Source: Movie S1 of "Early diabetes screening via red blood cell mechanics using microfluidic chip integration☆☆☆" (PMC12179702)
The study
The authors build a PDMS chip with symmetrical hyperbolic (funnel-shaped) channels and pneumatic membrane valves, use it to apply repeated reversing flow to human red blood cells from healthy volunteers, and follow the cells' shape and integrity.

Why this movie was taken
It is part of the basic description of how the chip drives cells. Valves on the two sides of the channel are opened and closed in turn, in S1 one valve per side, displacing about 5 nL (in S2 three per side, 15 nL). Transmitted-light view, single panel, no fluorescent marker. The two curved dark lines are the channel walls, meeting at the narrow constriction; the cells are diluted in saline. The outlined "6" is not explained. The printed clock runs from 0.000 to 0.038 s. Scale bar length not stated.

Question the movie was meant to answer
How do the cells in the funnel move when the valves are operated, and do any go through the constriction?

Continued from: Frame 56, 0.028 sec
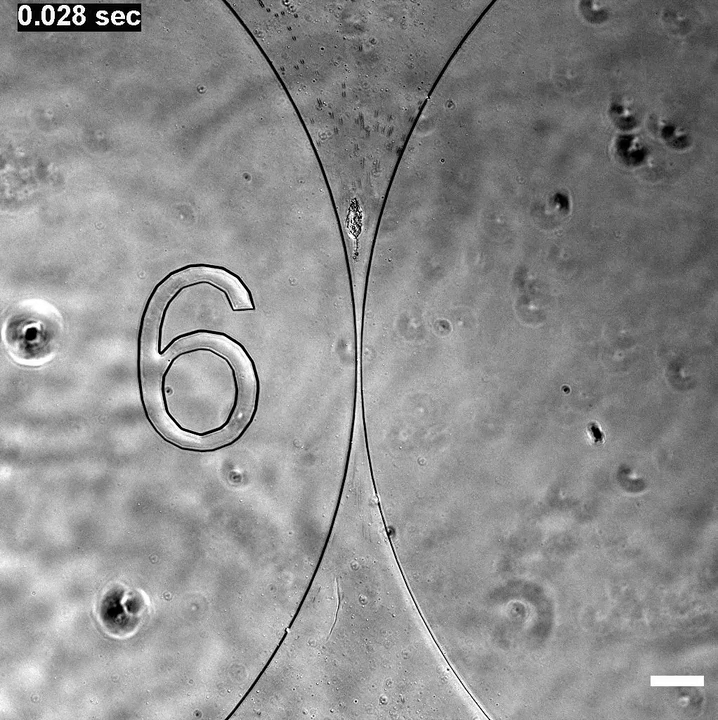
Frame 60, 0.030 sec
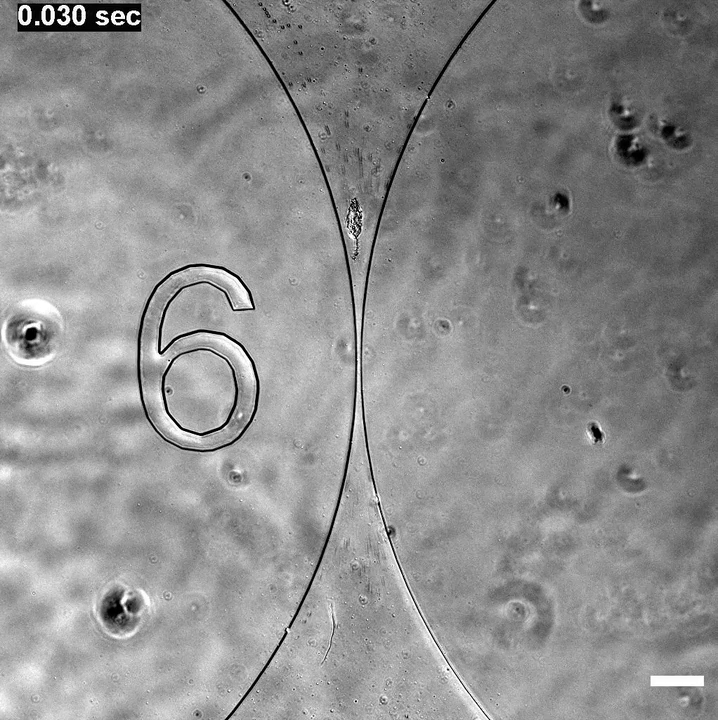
The third forward stroke continues at a steady pace, and more red cells are probably emerging from their fifth passage. The lengthwise streaks below the neck are more numerous by 0.029 s and darker farther down by 0.030 s, as expected where cells slow in the widening funnel. The thread ahead of them moves away about equally far in each half of the interval. No individual transit is resolved, but the first streaks again came about 2 ms after the turn. Repeated loading has therefore not visibly delayed the cells or made them stick at the neck, though damage too small to alter their transport would not show.

Another group nears the lodged mass, its streaks longest closest to it. These cells should face rising stretch while the emerging ones are compressed lengthwise, but blur still hides shape.

The mass and its taut stalk hold, and the side projections stay absent, consistent with steady drag toward the neck.

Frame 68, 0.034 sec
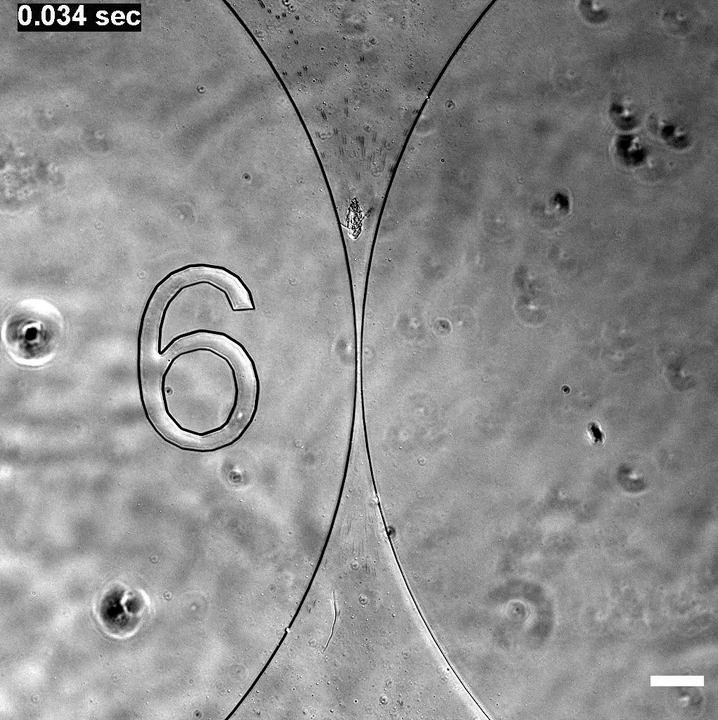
The third forward stroke has ended and a third return stroke is carrying the red cells back, probably as the opposite valve pushes. By 0.031 s the cells' streaks shorten to dots or brief dashes in both funnels. They stay nearly at rest at 0.032 s, then streak away from the lodged mass by 0.033 s while the thread below the neck backs toward it. This turn, 12 to 13 ms after the one near 0.019 s, shows the load repeating on schedule.

The pause reveals about twenty compact cells or small clusters beyond the neck, matched by a similar or larger drop above it, strongly supporting the fifth passage. They then blur and fade closest to the neck, probably entering a sixth, though no transit is resolved. Cells halted above the mass again turn back without crossing, so unequal load histories recur.

The mass's stalk slackens and bends at 0.032 s, disappears by 0.033 s, and both side projections are clear by 0.034 s. Its soft strands thus respond at the turn itself, through reversed drag or elastic recoil.

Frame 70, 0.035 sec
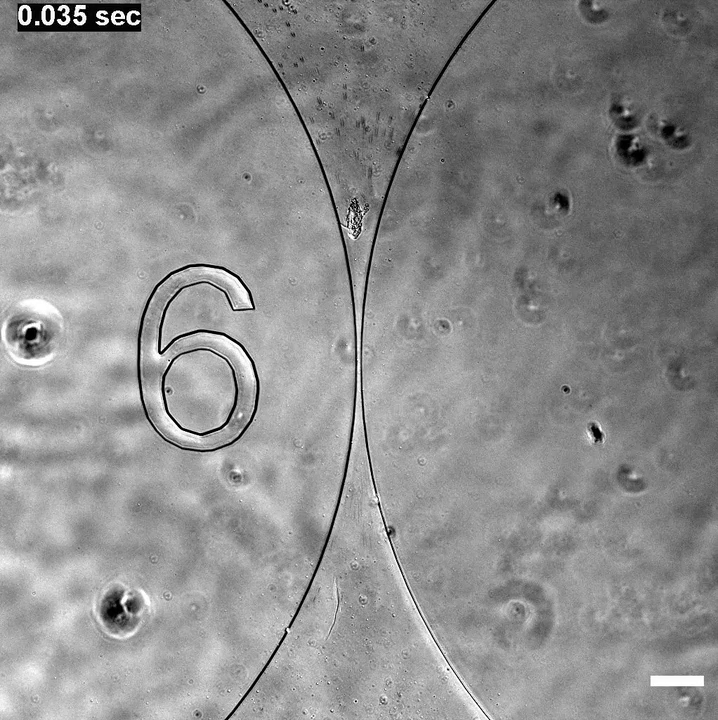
The third return stroke continues, and the spacing of the red cells now shows the flow field that should act on each of them. In the upper funnel, cells nearer the neck travel farther than those ahead of them, nearly twice as far across the group, so the group closes up lengthwise while spreading sideways as the walls diverge. The same gradient should shorten each cell and widen it across the channel, although its small size and blur still hide the response of membrane and skeleton.

The thread below the neck keeps backing toward it, and the streaks there have thinned to faint traces, which fits cells entering a sixth passage. A weak streak beside and above the lodged mass is probably a cell that had halted next to it and turned back. Fainter streaks between the neck and the mass are better candidates for the first cells re-emerging, but no transit is resolved.

The mass holds. Its free projection curls away from the neck as sustained drag would bend it, whereas the wall-reaching strand is unchanged.

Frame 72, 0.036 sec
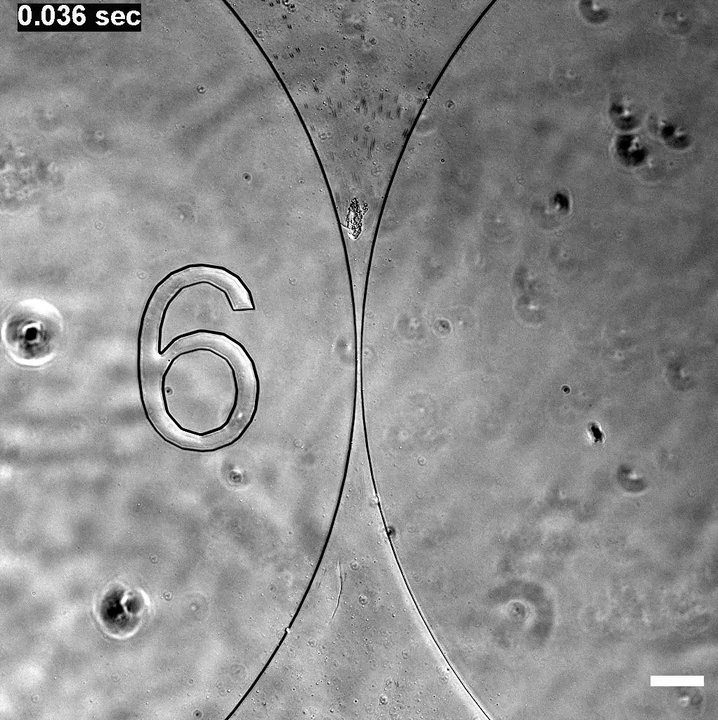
The third return stroke is still running, and the red cells of the sixth passage are probably passing the lodged mass. New faint streaks appear just above the mass and between it and the nearer wall, while only a bare trace remains below the neck. Streaks between neck and mass were visible by 0.035 s, 3 to 4 ms after the turn just before 0.032 s, much as in earlier return strokes, so three load cycles have not visibly slowed transport. No transit is resolved.

The weak streak seen beside and above the mass at 0.035 s has probably moved up the funnel with the flow. It covers roughly half as much distance again as the group ahead of it, so trailing cells are still catching up. That gradient should compress each cell lengthwise, but motion blur still hides its shape.

The thread below the neck keeps backing toward it, so the flow has not yet turned. The mass and both projections hold, consistent with sustained drag away from the neck.

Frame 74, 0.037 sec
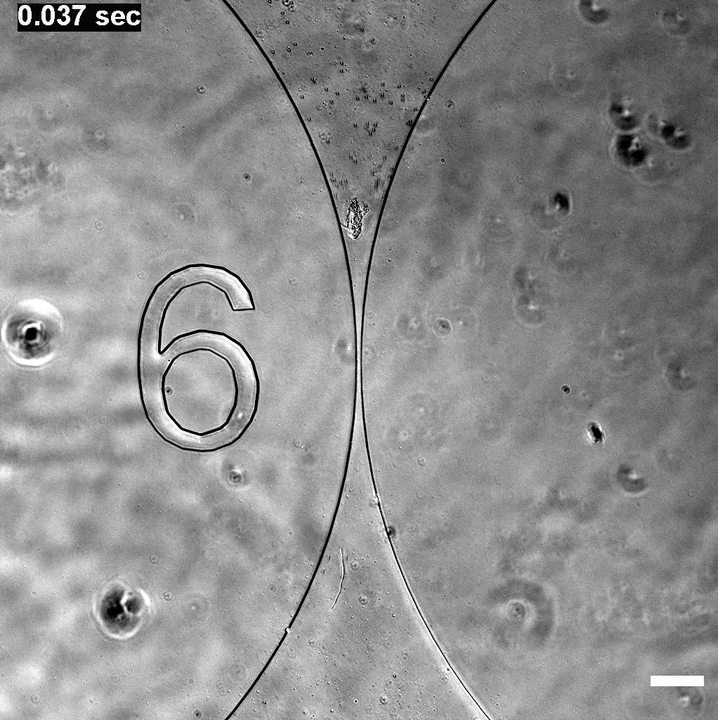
The third return stroke is running down, probably because the valves are switching again, and red cells from the sixth passage are now plainer above the neck. Streaks in the upper funnel shrink to dots or brief paired dashes, while the thread below the neck still advances toward it, a little less than in the millisecond before, so the flow has slowed but not yet reversed. Similar slowing set in from about 0.024 s, so the 12 to 13 ms cycle still holds.

Short, dark streaks now lie just above the lodged mass near both walls, where only faint ones showed before. Flow away from the neck makes re-emergence the likeliest source, though no transit is resolved. Their two-sided arrangement suggests that the mass splits the stream, so cells squeezing past it may also feel extra shear near the walls.

The slower cells look compact and unfragmented, but mild stretch or membrane damage remains below resolution. The mass and its projections hold, so drag there has not visibly reversed.

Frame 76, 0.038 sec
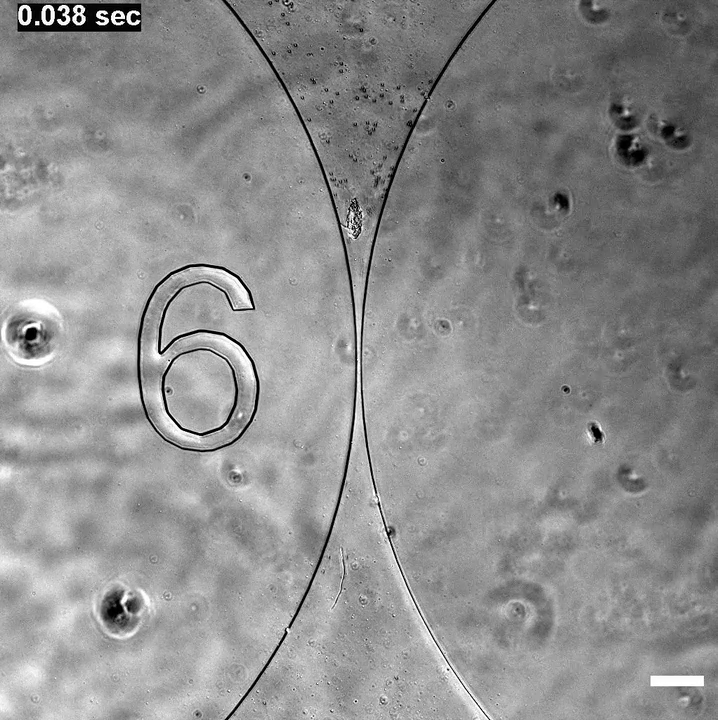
The third return stroke has stopped and the red cells are close to their turning point, probably because the valves have switched. In the upper funnel their dashes shorten towards dots with almost no advance, and the thread below the neck barely moves, ending almost exactly where it lay at time zero. This pause comes about 12 to 13 ms after the one near 0.025 s, completing roughly three load cycles.

A few short streaks now lie beside the lodged mass, and fainter ones just below it, where the channel is narrower and residual flow fastest. They are probably late cells of the sixth passage, though their direction is unclear. The mass's free projection blurs while the wall-reaching strand stays, as at the turn near 0.013 s, so drag is probably slackening or starting to reverse.

Overall, cells shuttle with the flow. At each forward stop about half of those seen above the mass have gone and some twenty have appeared beyond the neck, so many almost certainly cross it repeatedly, while others turn back before reaching it. No transit is resolved. Cells show no gross fragmentation, but deformation and subtle damage cannot be judged here.

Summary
Human red cells are carried by valve-driven saline through a funnel whose converging walls should stretch them and whose diverging walls should let them shorten. Their spectrin-actin skeleton and surplus membrane area normally allow such shape change without rupture. Over 0.038 s the cells shuttle through about three cycles of 12 to 13 ms. Forward strokes toward the lower funnel end between 0.006 and 0.007 s, at 0.019 s, and between 0.031 and 0.032 s; return strokes end between 0.012 and 0.013 s, at 0.025 s and near 0.038 s. Cells speed up near the neck and slow beyond it. The first probably emerge below the neck about 2 ms after each turn, and above it 3 to 4 ms after. The flow stays strong until the last 1 to 2 ms of a stroke, so valve switching, more than exhausted volume, probably ends it. By 0.038 s the thread is back at its starting place and the upper funnel is again populated much as at zero, so opposite strokes cancel and few cells seem to be lost or stuck. A lodged mass stays above the neck throughout. No gross fragmentation is visible, but stretch and subtle membrane damage are unresolved.

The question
The movie answers this well for movement and indirectly for passage. The cells clearly move back and forth with the flow: they streak toward the neck at 0.002, 0.015 and 0.028 s, and away from it at 0.008, 0.021 and 0.033 s, with pauses between. Many almost certainly cross the constriction. At each forward stop (0.006, 0.019 and 0.032 s) the bodies distinguishable above the mass fall from about 45 to 50 to between 20 and 30, while about 20 appear beyond the neck; by the next return stop these have gone and the upper number has recovered. Other cells turn back first. No single transit is resolved, so crossings are inferred, counts are approximate, and deformation cannot be measured. How many valves act is not visible here. In the authors' companion movie of the same channel and mass, each stroke carries cells right across the field, sweeping at least five times as much channel area in a cycle of about 0.1 s, so the present movie is probably the smaller, one-valve-per-side case.

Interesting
1. Neighbouring cells probably receive unequal loading, because some cross while others turn back above the neck (0.019 and 0.032 s). I am fairly sure of the difference, but not of any effect. Tracking cells at a higher frame rate, then measuring each one's deformability against its passage count, would test this.

2. The lodged mass appears to bear soft strands that form a stalk toward the neck on forward strokes and free projections on return strokes. I am fairly sure of this refolding, because the companion movie shows the strands switching sides in the same way with each slower stroke, but their identity is unknown: aggregated cells, fibrin, platelets or debris. Staining for these, and comparing cell damage with and without the mass, would show whether it adds shear.

3. The 12 to 13 ms cycle is much shorter than the elastic recovery time of roughly 0.1 s reported elsewhere [PMC13303521], so stretch might accumulate between passes. Against this, cells leaving another hyperbolic constriction regained a near-circular outline in the expansion [PMC6843121], so the widening flow may undo it. This is speculative. High-magnification, short-exposure imaging at both exits, with varied cycle times and a haemoglobin-release assay, would test it.

